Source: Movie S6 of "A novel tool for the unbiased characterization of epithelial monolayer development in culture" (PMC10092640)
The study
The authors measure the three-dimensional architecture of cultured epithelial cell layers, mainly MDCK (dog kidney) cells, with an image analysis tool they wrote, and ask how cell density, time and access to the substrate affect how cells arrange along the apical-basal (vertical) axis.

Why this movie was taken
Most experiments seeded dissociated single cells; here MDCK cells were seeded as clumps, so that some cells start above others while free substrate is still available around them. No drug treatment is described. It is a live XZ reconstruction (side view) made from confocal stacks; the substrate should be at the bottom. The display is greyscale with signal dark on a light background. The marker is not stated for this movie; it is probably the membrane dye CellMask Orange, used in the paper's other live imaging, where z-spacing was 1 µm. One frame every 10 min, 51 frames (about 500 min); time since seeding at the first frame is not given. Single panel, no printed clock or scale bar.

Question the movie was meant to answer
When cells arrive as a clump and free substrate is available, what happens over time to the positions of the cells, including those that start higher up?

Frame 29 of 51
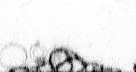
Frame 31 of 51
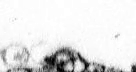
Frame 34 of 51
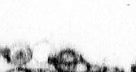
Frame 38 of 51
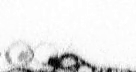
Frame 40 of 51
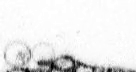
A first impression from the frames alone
One clump member may be expelled rather than join the layer. Seen: a dense knob is pressed against the mound through frame 38. It lengthens into a shelf under the pale round profile, separates from the mound by frame 43, appears as a cup on that profile at frame 45, and a small stained body remains above the layer by frames 48-51. The mound loses height over much of the same period. Inference: knob and balloon may be one cell, with dense body and giant bleb, that detaches from the clump. If so, the stack resolves partly by losing a cell and not only by upper cells descending, which changes the answer to the movie's question. Established: epithelia, including MDCK layers, can extrude cells apically.

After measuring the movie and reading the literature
Cell apparently leaving a clump is probably a bystander
In one side-view movie of a kidney-cell clump flattening into a sheet, one dark lump and one pale sphere look as if a cell is being thrown out, but the sphere was beside the clump hours earlier and its ending looks like a round object leaving the plane of view; a single slice cannot decide finally.

What cannot be tested comes first: this is one slice of one clump, with one knob and one sphere, no nuclei and no death marker. The stack needed to follow them in Y is not available. The conclusion concerns this event only.

The movie asks whether upper cells of a clump come down to the substrate. The first reader suggested that one cell might be thrown out instead.

The knob is real. It is very dark, pressed against the mound in frames 31-38, drawn into a shelf in 39-42, separate in the slice at 43, and on the pale ring's rim at 44-45.

Its history does not favour expulsion. At frame 29 it appears left of the mound with a partial gap, and clear contact follows. A pale sphere was beside the mound from frame 11. It is small and filled at 28 and large again by 30. At 48-50 it is again small and filled while its neighbour is hollow. A round object sliding out of a vertical slice would do this. The late stained body is then the edge of a sphere, not a condensed remnant.

Several measurements weaken this. Dense material lies between sphere and mound in frames 12-16, and a small ring at the mound's foot in 7-10 could be an earlier stage. The sphere's centre rises between frames 11 and 30, its width changes unevenly, and its lower edge could not be measured. One sphere throughout is therefore inferred.

The proposed link to flattening was tested and came out against expulsion. The mound sinks over frames 8-21, pauses, sinks again over 29-38, fastest over 36-44, and no faster after the separation (-0.72 px/frame).

Companion movies advise caution. Two free rounded cells with dense caps in S4 change between rings and discs; the one measured appears to settle into the layer. Similar bodies gather above the layer in S5. None of three opened movies showed a clump member leaving, though only S5 is a fair partial test.

The paper says all clump cells adhere. Figure 10B follows three coloured upper cells, all reaching the layer, and shows the shelf and pale bodies without comment. "All" is thus not strictly demonstrated, but this knob is weak evidence against it. Extrusion from crowded epithelia is established.

Verdict: a bystander rounded cell or remnant crossing the slice (about 65%), a retracting or settling neighbour (20%), or true detachment of a clump member (15%). The full stack over frames 7-51 would settle it.

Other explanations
(a) A clump member detaches, as the first reader proposed: about 15%. For: contact then separation, knob and ring ending together, possible earlier contact in frames 7-16, fastest sinking across frames 36-44. Against: the partial gap at frame 29, the sphere's earlier presence, and descent that resumes before frame 38 and does not speed up after 43. The first reader's own test, that descent begins after detachment, came out against it.
(b) The knob is a protrusion or the top of a neighbouring mound cell in another Y plane that retracts or settles, and the sphere is unrelated: about 20%. For: in frames 38-43 the knob moves about 10 px left while the ring moves only 2-4 px; continuity with the mound in 39-42; many cells packed around the mound in the Figure 10B top views. Against: it separates in this slice and then lies on the ring's edge.
(c) Dying cell with a giant bleb: compatible with the best reading or with (a), but untested. In S4, 1 of 2 capped rounded cells was measured and appears to settle (top 25 to 16 px, frames 46-66; identity between sampled frames inferred), so this look alone does not diagnose death.
(d) Repeated frames or display change: not supported; background is constant at 2 and every frame differs from the next. A sharp vertical edge between ring and dense patch in frames 14-16 is unexplained.

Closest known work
PMC10092640 (source, passages opened) is nearest: the same clump; it reports descent of upper cells and, elsewhere, cells attached above layers, but no clump member leaving.
PMC4337653 (passages opened): crowded epithelia extrude cells apically, MDCK among the cells used; an established layer, not a settling clump.
PMC11285874 (passages opened): aggregates spreading on confined patterns; cells detach at the adhesive boundary and move back up; recirculation, not loss.
PMC11378474 and PMC7810754 (openings only): extrusion in monolayers.
Six searches found no documented expulsion during clump spreading. What would be left as new is loss of a cell from a settling clump, which this movie does not establish.

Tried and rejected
Automatic arc fitting followed the big left sphere in most frames (radius 13-14 px) but failed on the faint right one, so its extent comes from thresholded columns, which may include the left sphere's edge near x=30, and from contrast-stretched frames. Component detection and knob edge detection were contaminated by the left sphere and layer; row profiles were used. Widths in a check for frames 25, 26 and 46-51 merge with neighbours and are not used. Cells could not be counted in one slice without nuclei.

